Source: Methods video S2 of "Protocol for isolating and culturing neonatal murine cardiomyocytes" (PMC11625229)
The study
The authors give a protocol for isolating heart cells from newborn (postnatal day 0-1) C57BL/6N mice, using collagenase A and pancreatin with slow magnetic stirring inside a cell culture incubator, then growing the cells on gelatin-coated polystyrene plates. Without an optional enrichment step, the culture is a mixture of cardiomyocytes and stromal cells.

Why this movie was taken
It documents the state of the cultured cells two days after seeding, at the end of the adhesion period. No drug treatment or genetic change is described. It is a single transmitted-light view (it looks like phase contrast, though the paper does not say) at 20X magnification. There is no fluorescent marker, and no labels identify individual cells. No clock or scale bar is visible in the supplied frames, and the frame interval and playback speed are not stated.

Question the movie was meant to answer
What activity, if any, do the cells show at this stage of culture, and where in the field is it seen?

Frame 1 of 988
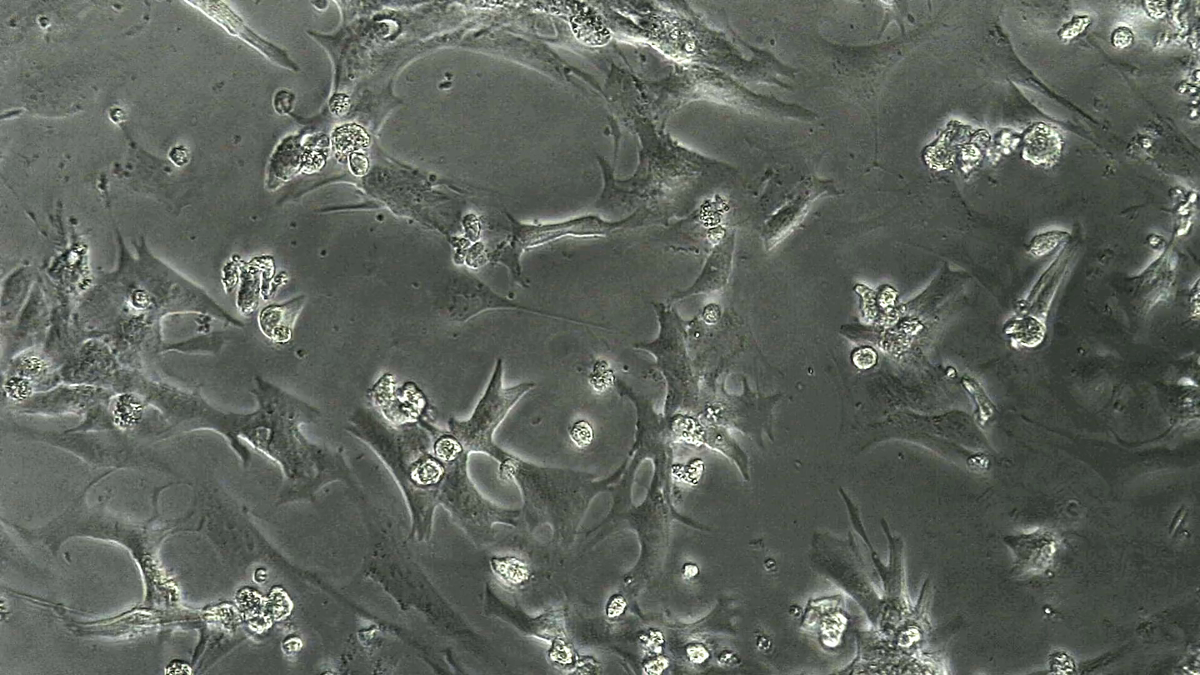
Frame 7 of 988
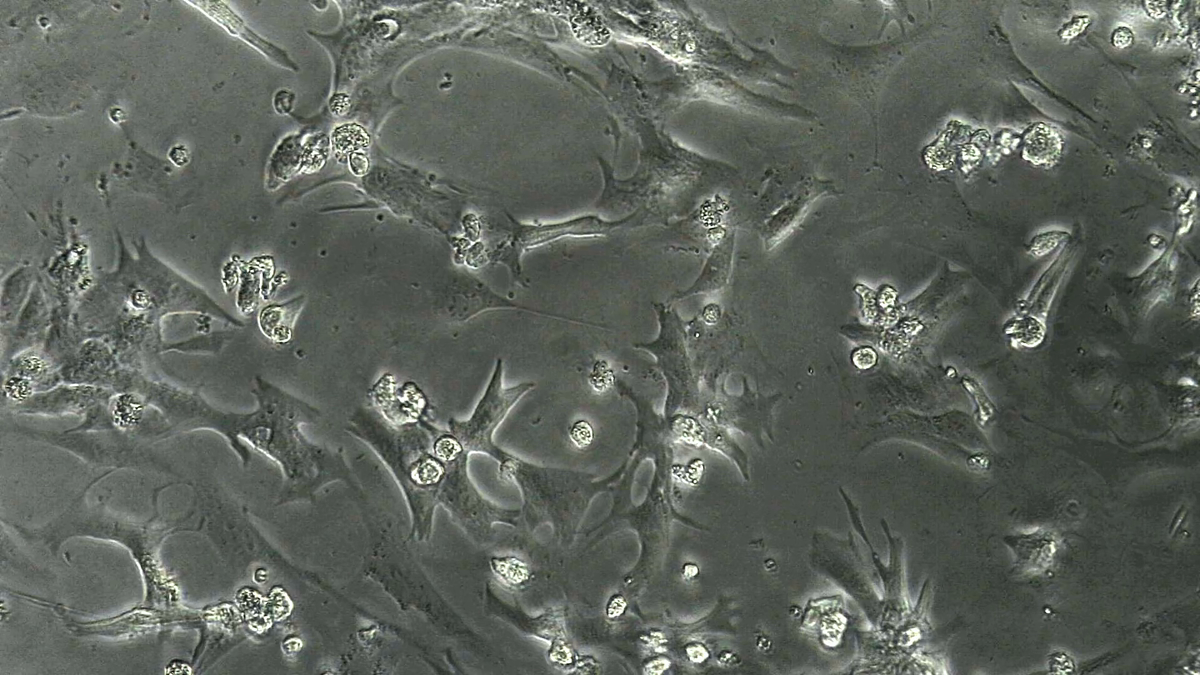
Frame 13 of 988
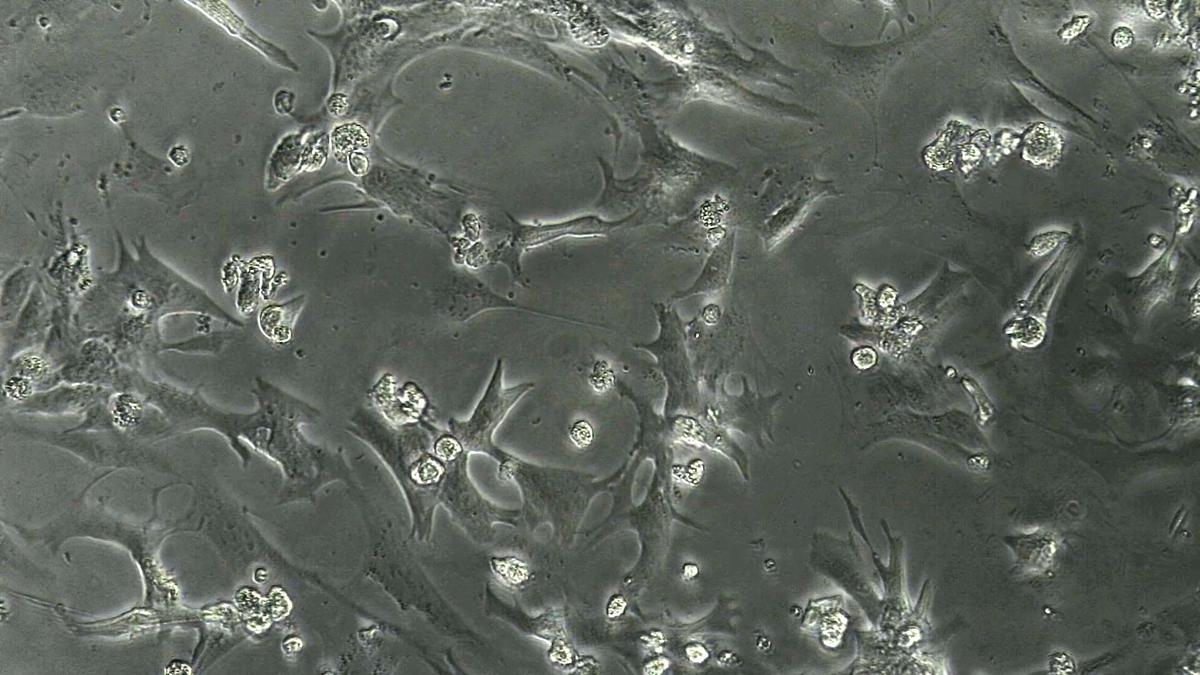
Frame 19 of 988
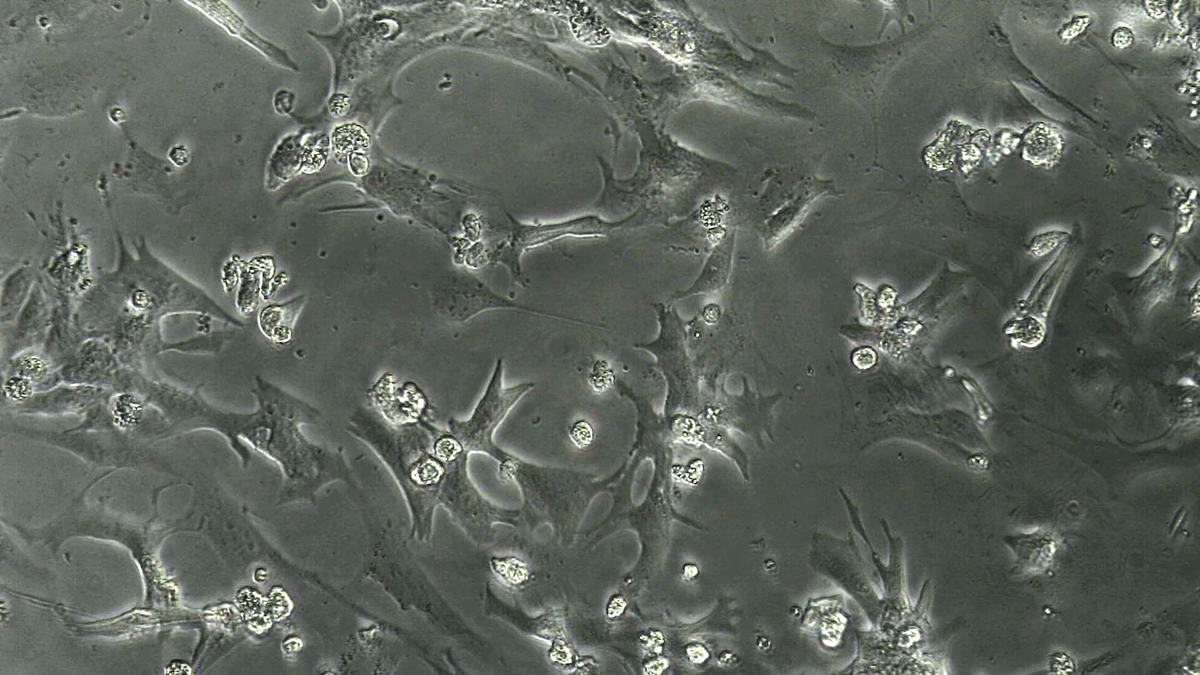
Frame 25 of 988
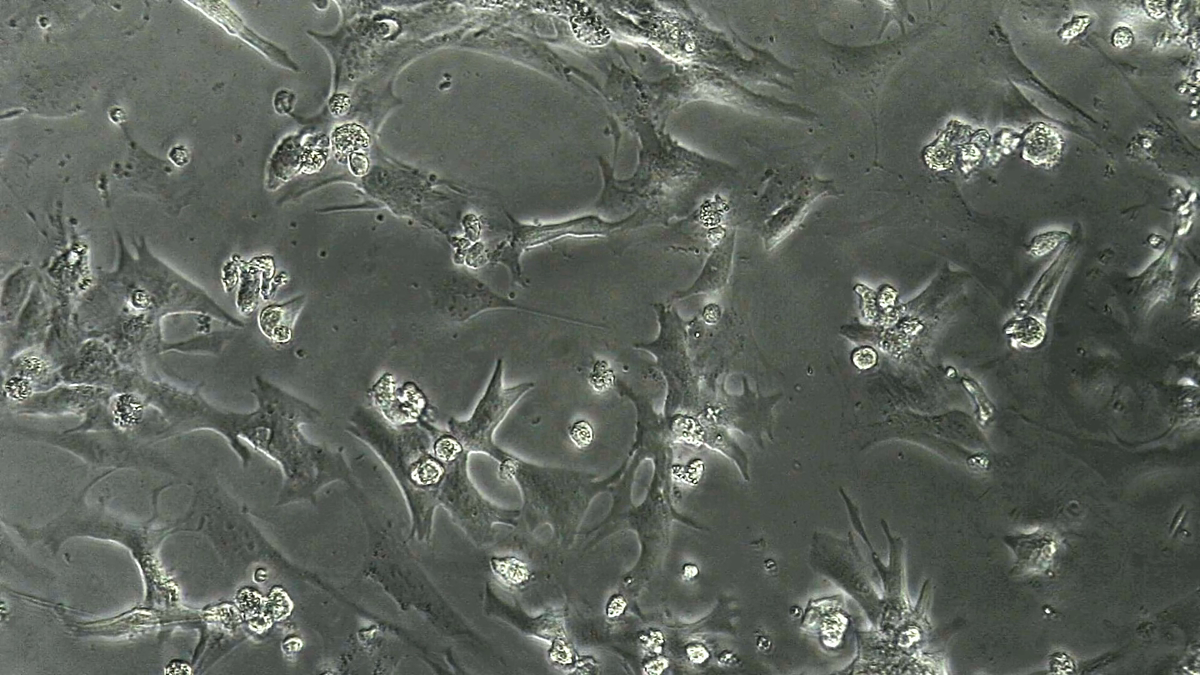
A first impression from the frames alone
Two apparently separate cells match beat for beat. The notes record the small angular cell matching all 32 beats of the slowest group, although no joining strand is obvious. Nearer-looking, better-connected groups fail to synchronise. A thin lamella invisible in transmitted light, a stromal cell relaying current, or pull through an unseen sheet could explain the match. Pull through the stiff polystyrene itself is unlikely. If the angular cell is only dragged, it should move toward the broad cell. If it contracts itself, its own opposite edges should approach each other.

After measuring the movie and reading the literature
Two heart cells beat together across faint bridge
In one movie, one pair of heart cells that look separate contract together on all 32 complete, irregular beats, and averaging the frames shows faint, thin cell material between them, though what carries the signal was not tested.

What was not tested comes first: no stain, voltage or calcium signal, gap-junction block or cut exists for this movie, so what links the two cells is inference. The finding concerns one pair in one movie; the other two movies cannot show it.

The first reader's observation is right. The small angular cell contracts with the broad cell on 32 of 32 complete beats, with none extra or missed. The rhythm is irregular, 22 to 40 file frames between beats, and the angular cell follows it (interval correlation 0.92). Shifting one record in time matches at most 23 beats, and shuffling its intervals at most 20. Ten other active regions are uncorrelated with the broad cell, and nearby debris hardly moves, so shake or compression does not explain it. The lag averages zero within the sampling limit, so no leader can be named.

The angular cell is very probably contracting and not simply carried. Its opposite edges approach on 31 of 31 measured beats, by 0.35 pixel vertically and 0.30 horizontally; objects passively riding on the broad cell show false strain of at most 0.10. Its interior brightens, and its far edge moves more than its near edge, the reverse of simple dragging.

"Apparently separate" is the weak part. Averaging the frames reveals a very thin flat cell with a nucleus-like oval, a clear margin and faint strands in the gap. Measurements there are mixed. The middle of the gap, the oval and the margin show no significant pull toward the broad cell, but strands beside the broad cell move 0.35 pixel toward it, perhaps partly edge glare, and a patch beside the angular cell moves 0.07. The area has little texture, and two methods disagree in the same window. A weak mechanical link is thus not excluded.

The best reading, at about 0.8, is that both are cardiomyocytes coupled electrically through this faint material, either a stromal cell or a thin muscle-cell extension. Mechanical triggering, dragging and a single large cell remain as minor rivals.

The source paper states only that cells beat at two days, that cultures are mixed and that the video documents beating; all its figures are stills or schemes without beat data. Synchrony of two cardiomyocytes through one or two fibroblasts has been built and measured on a chip (PMC3123623), and through direct contact (PMC517946). What remains new is one natural example in mouse culture whose bridge is nearly invisible in single frames. That is ordinary biology with modest interest.

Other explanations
1. Passive dragging of a non-beating cell (about 0.05). For: small motion toward the broad cell in two gap windows, and both upper and lower edges shift upward. Against: far edge moves most, opposite edges approach 31/31, interior brightens, and three mid-gap windows show no significant pull.
2. Mechanical triggering through strands, lamella or substrate (about 0.09). For: the same two moving windows. Against: motion is not detected across the middle, still debris nearby, and polystyrene is stiff (established knowledge). Pull below about 0.1 px mid-gap cannot be excluded.
3. Chance (below 0.01): 32/32 against at most 23 under time shifts and 20 under interval shuffling.
4. Shake, flicker or compression (below 0.01): debris and ten other regions do not share the signal.
5. One very large cell with two thick parts (about 0.05): the thin margins and nucleus-like oval argue for a separate cell, but there is no membrane stain.

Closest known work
Nearest: PMC3123623 (opened): two cardiomyocytes joined through one or two fibroblasts on a chip synchronise, with delays of 0.7-6 ms (average 3) through one and 11 ms through two. Same: spaced myocytes beating together through flat cells in phase contrast. Differs: built chambers, identified cells, electrical recording, and occasional loss of synchrony. Left as new: only one unplanned pair in ordinary mouse culture, cell types unproven, no beat lost in 32. PMC517946 (opened): two isolated rat myocytes synchronise about 90 min after contact through a microchannel; no intermediate cell. PMC4632504 (opened): impedance of fibroblast/cardiomyocyte co-cultures, populations rather than a pair. PMC8178324 and PMC10920281 seen as abstracts only. No paper on pacing by substrate deformation surfaced.

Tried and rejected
Tile-wise spectral map: drift dominated the angular cell, so local tracking with drift removal replaced it. Statement that the whole gap is still: withdrawn after eight windows were tested; two outside the broad cell's edge window move slightly toward it. The window at x 990-1005 moves 0.34 px but touches the broad cell's edge; whether the strand window beside it is real strand motion or edge glare is unresolved. Ordering the cells by lag: not resolvable; although all 12 peak differences favour the angular cell, half-rise lag averages zero. Beat amplitudes correlate only moderately, 0.38. Conversion to seconds not attempted, as the capture rate is unstated.

